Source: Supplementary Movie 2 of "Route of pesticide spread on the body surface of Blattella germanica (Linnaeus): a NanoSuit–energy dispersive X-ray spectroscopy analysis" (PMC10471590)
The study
The authors put a small volume of a non-poisonous, pesticide-mimicking oily liquid on chosen sites of the body surface of third-instar German cockroach larvae (about 6 mm long) and follow where it goes, by light microscopy and by electron microscopy with elemental analysis.

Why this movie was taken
It is the direct light-microscope view of one application site, the middle of the ventral surface in the posterior body segments (site no. 4), seen from above. The untreated larva was lightly cold-anaesthetised and fixed with double-sided tape. The liquid (0.2 µL; 5% polydimethylsiloxane in n-paraffin) is delivered from a glass micropipette. It is colourless and transparent, with no dye or fluorescent marker, so it can be seen only through changes in reflection and shading. Single panel, natural colour, LED lighting. The methods cite a 1000-fps high-speed camera, while the legend calls it time-lapse; the playback interval, scale bar and clock are not given.

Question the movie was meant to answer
After the liquid touches the ventral surface, does it move, and if so where and how fast?

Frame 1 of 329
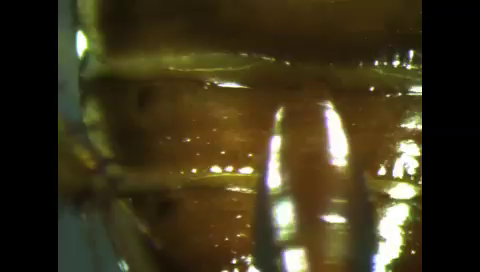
The abdomen's underside is built as a row of hardened cuticle plates, the sternites, joined by flexible intersegmental membrane that folds where one plate overlaps the next. Here the tanned sternites are separated by paler transverse bands, probably the thin plate margins and folds, which run out to the lateral edge of the body, where the ventral plates meet the side of the abdomen. In insects generally, the epicuticle carries a film of waxy hydrocarbons that limits water loss and repels water, yet an oil of low surface tension should wet it readily. The folds are also narrow enough to act as capillary channels, and in cockroaches the abdominal spiracles, the openings to the tracheal airways, lie along the sides. The experiment therefore asks whether oil placed mid-ventrally stays put, spreads over the plates or is drawn along the grooves toward the flanks. Any flow would probably be passive wetting, since the larva is anaesthetised.

At present the glass micropipette lies over the midline sternites, its tip near a segment border. On the flank side of the glass the cuticle glints as separate small points and the folds stand out, but on the other side the plates carry broad, continuous glare. That could be smooth dry cuticle facing the lamp or a liquid film already in place, so a single frame cannot tell me whether this surface is dry.

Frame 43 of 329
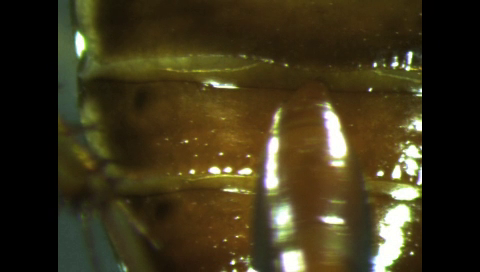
The ventral cuticle shows no spreading oil: no liquid front crosses the sternites or runs along the folds toward the flank. The separate glints on the flank-side plates persist and the dark line at the plate edge stays continuous, whereas an advancing film should merge or erase such reflections. The clearer view shows the pipette tip lying across this edge, where sternite gives way to the paler fold, so released oil would meet plate and groove almost together. A film already present at the start is not excluded.

The plates, the tip, the lateral body edge and the leg all shift by a similar small amount toward the flank, so most of this is a drift of the whole specimen or view and says little about the abdomen. Each of two successive sternites also bears a dark spot near its lateral side. This serial repetition suggests cuticle pigment or a muscle attachment; I would not call them spiracles, which in cockroaches open farther out along the flank.

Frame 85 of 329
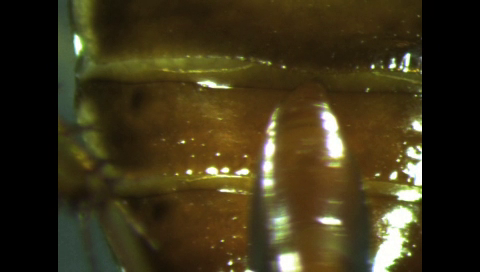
The ventral cuticle shows no advancing oil front. The row of separate glints along the hind margin of the sternite under the pipette keeps its spacing, the dark plate edge by the tip stays continuous, and the pale folds show no meniscus moving toward the flank. A low-surface-tension oil should wet waxy epicuticle readily once released, so either too little has left the tip or a thin transparent film goes unseen.

The abdomen now begins to move in its own right. The sternites, tip and shaft shift together toward the flank throughout the interval, by about 3% of a sternite's length. The leg and the lateral body edge move roughly half as far, while the flank-side dark spot moves a little farther than the midline cuticle, closing on the body edge. Glass and plates travelling as one fits contact, with the pipette pressing and turning the compliant abdomen or the larva carrying the pipette. Reflections along the pipette become more broken, but a small change in angle could explain that as well as liquid moving inside.

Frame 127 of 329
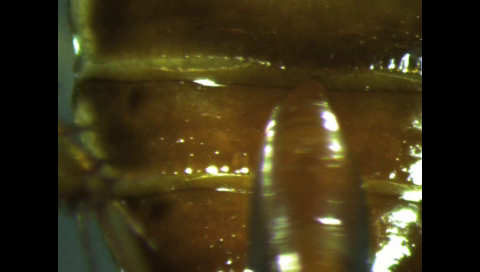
The abdomen's movement changes direction: the midline sternites and the pipette tip almost stop shifting toward the flank and start to move forward, along the direction the pipette points. The leg and lateral body edge do not follow, and the flank-side dark spot keeps creeping toward the body edge. Glass cannot shorten, so a tip travelling along its own axis means the pipette advances or tilts, or the body pushes it; weak movement by the larva is not excluded.

A new mark appears with this push. On the sternite in front of the tip, a fine curved dark line with a bright streak beside it becomes visible about a third of the way through the recording and then persists. A slight buckle in the thin cuticle is likeliest, but an underlying plate edge showing through, or the rim of a thin liquid film, could look alike.

Elsewhere no oil front is visible: the hind-margin glints stay separate and no meniscus runs along either fold. Highlights on the pipette and the broad glare on the far side of it shrink steadily, as a change of angle would produce. A small patch beside the shaft, near the hind margin, is probably a reflection, since the adjacent glints do not merge.

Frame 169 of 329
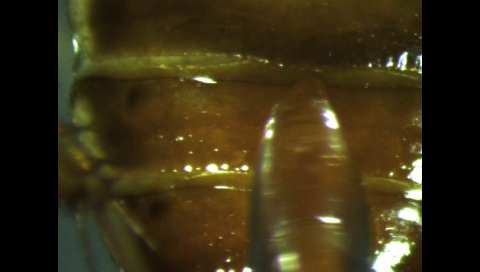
The midline sternites are carried forward more firmly, by about 2% of a sternite's length, and the pipette tip goes with them at the same pace. The leg stays still and the flank-side dark spot creeps only sideways, so the flexible membranes let the central cuticle move relative to the flank. A smooth shaft sliding along its own length would look motionless, so its apparent stillness is no evidence that the glass is fixed; an advancing or tilting pipette pushing the plates explains the motion best. The movement is one-way, without rhythmic pumping, although the time covered is unknown.

The curved line on the sternite ahead lengthens, and its dark part migrates toward the flank faster than the plate beneath it. It grows in step with the push, which favours a travelling buckle, but a liquid rim is not excluded.

No other sign of flow appears: the hind-margin glints stay separate, the plate edge beside the tip is continuous, and neither fold carries a meniscus. The patch beside the shaft begins to fade while its neighbouring glints persist, supporting a reflection. The glare on the far side of the pipette keeps shrinking and breaks into granular points, the opposite of what a newly spreading smooth film would do, though a thinning film could also do it.

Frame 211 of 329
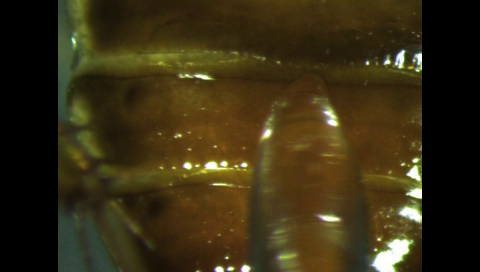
The forward displacement of the midline plates is at its fastest. Sternites, folds and tip advance together by nearly 3% of a sternite's length, evenly through the interval, while the leg stays in place and the flank-side dark spot slides a little closer to the body edge. Such smooth, shared motion fits a pipette pressing on a soft abdomen, although a weak contraction by the lightly anaesthetised larva remains possible.

No oil front can be seen on the treated sternite or in the folds: the hind-margin glints remain distinct, the dark plate edge stays continuous on both sides of the tip, and the pale folds keep their sharp borders out to the flank. An elongated glint on that plate edge, between tip and flank, shortens at its tip-side end while a second, fainter streak appears on its flank side. Unchanged cuticle separates it from the tip, so a reflection sliding along a tilting edge explains it better than an oil front.

The curved line on the sternite ahead darkens and reaches farther toward the flank while the plates are being pushed. I still read it as a probable buckle, with a film rim as the less likely alternative.

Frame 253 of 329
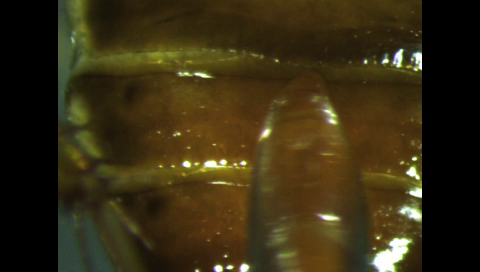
The forward push on the sternites dies away. Plates and tip still advance together, but by only about half as much as before, and they have almost stopped by the end, while the leg stays still. The curved line on the sternite ahead slows with them. It now runs as a distinct dark stroke with a fainter continuation toward the midline, and it hardly travels any farther once the push ends. A line that stops when the plate stops is better explained by deformed cuticle, or by an inner edge seen through it, than by oil spreading freely, although a contact line pinned on the cuticle could also halt.

No oil front crosses the treated sternite or enters the folds. The glints along the plate margin stay separate, the dark plate edge runs unbroken to both sides of the tip, and the two-part glint between tip and flank does not extend toward either. A groove fed with a wetting oil should carry a visible meniscus sideways, so the fold has probably not received enough liquid to act as a capillary channel, though a film hidden under the glass remains possible. The glare on the far side of the pipette shrinks more slowly, as expected if tilt caused it. No rhythmic pumping is seen.

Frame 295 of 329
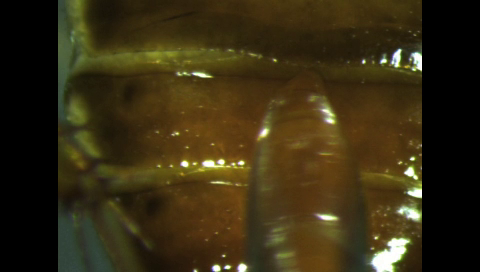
The ventral cuticle still shows no oil front this late in the recording, either over the sternite or along the folds. The hind-margin glints stay separate, the dark plate edge is continuous beside the tip, and the fold emerging from under the shaft on the side away from the flank keeps its sharp, meniscus-free borders. Oil either remains held in the glass or lies as a film too thin or too hidden to see.

The forward motion of the plates has ended, and they now slip toward the flank instead, steadily through the interval and by about 2% of a sternite's length. The tip and the visible shaft shift with them by the same amount, while the leg and lateral body edge stay still, which argues against whole-image drift. Because glass and plates move as one, the abdomen is probably being dragged by a small pipette movement, although a weak contraction by the larva carrying the pipette is not excluded. The glare on the far side of the pipette stops shrinking as the forward push stops, which supports tilt as its cause. The curved line on the sternite ahead stays in place on its plate and is now at its darkest.

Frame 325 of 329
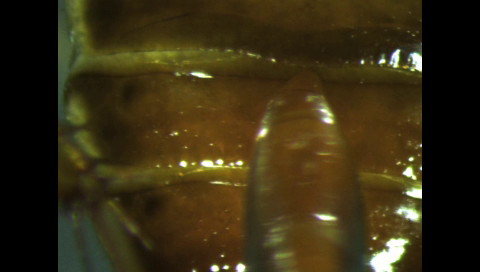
The ventral cuticle gains no visible oil film as the recording nears its end, so these frames give no route or speed for spreading. The hind-margin glints stay separate, the plate edge beside the tip is unbroken, and the folds on both sides of the pipette keep their borders without a travelling meniscus. Oil probably remains held in the glass or hidden beneath it. A stable transparent film already in place before the first frame would also show no moving front.

The central sternites and the pipette continue their small, even shift toward the flank together, while the lateral body edge and leg stay put. The soft abdomen is therefore probably still deforming under contact, with a weak contraction possible. The flank-side streak of the plate-edge glint disappears and the curved dark line on the neighbouring sternite fades somewhat without moving on. A slight tilt of the plates, or a buckle easing, would explain both without flow.

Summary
The abdominal venter is a series of stiff sternites hinged by flexible folds. A low-surface-tension oil should wet the waxy epicuticle, and the folds could carry it by capillarity toward the flank. Over 329 frames no such flow became clearly visible. In frame 1 the pipette already lies over the sternites, and its tip stays at the same plate edge throughout. The row of glints on that sternite remains separate and no meniscus runs along either fold.

The abdomen did move, smoothly and together with the tip. After an early drift shared with the leg, the plates shifted toward the flank until about frame 85, then forward along the pipette's direction by roughly 7% of a sternite's length until about frame 250, then toward the flank again. After about frame 100 the leg stayed still. The flank-side dark spot moved farther than the midline cuticle and closed on the body edge, so the venter flattened or rolled. Pressure from an advancing or tilting pipette is likeliest, with weak contraction possible. Broad glare on the far side of the pipette lost about 60% of its area by frame 253, then stopped shrinking when the forward push stopped, which fits tilt, though a thin film could contribute. The file holds each picture for about six frames, so it contains only some 56 distinct pictures. With no clock, speeds and the absence of pumping cannot be put into seconds.

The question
This movie, as I can read it, does not clearly answer the question. I saw no certain liquid front, direction or speed. Frames 85, 169, 253 and 325 are the best evidence: the glint row, the dark plate edge beside the tip and the fold borders all persist, which argues against a thick film crossing these areas during the recording. It does not show that the oil stays put, because release itself is not visible. Oil could remain in the glass, lie hidden beneath it, or form a thin transparent film, perhaps present before frame 1. The one travelling feature, a curved line on the sternite ahead of the tip, moves while the plates are pushed forward and stops when they stop, so it is better read as deformed cuticle than as spreading oil, but a film rim is not excluded. The movie therefore neither supports nor refutes transport along the folds.

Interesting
1. The midline plates move with the glass while the leg does not, and the flank-side spot closes on the body edge. The intersegmental membranes may let the venter deform under light contact, which could open or close potential oil channels. The movement is clear, but its cause is uncertain. Compare dead and anaesthetised larvae with a dry pipette, tracking plates and glass separately.

2. A fine curved line appears on the neighbouring sternite at about frame 100, lengthens, migrates toward the flank faster than the plate, halts by about frame 250 and fades slightly after frame 295. Its timing follows the push, suggesting a buckle of thin larval cuticle or an inner plate edge showing through; a film edge is less likely. My confidence is moderate to low. Repeat with a dry pipette under varied lighting: a buckle should reappear without oil.

3. Glints line the hind margin of the sternite, and a dark spot recurs near the flank on successive plates; the opposite flank is out of view. The glints may mark setal bases or surface relief that could pin or guide oil; the spots may be pigment or muscle attachments. The spots' repetition is fairly certain, their identities are not. Electron microscopy of the margins and muscle staining beneath the spots would test this.

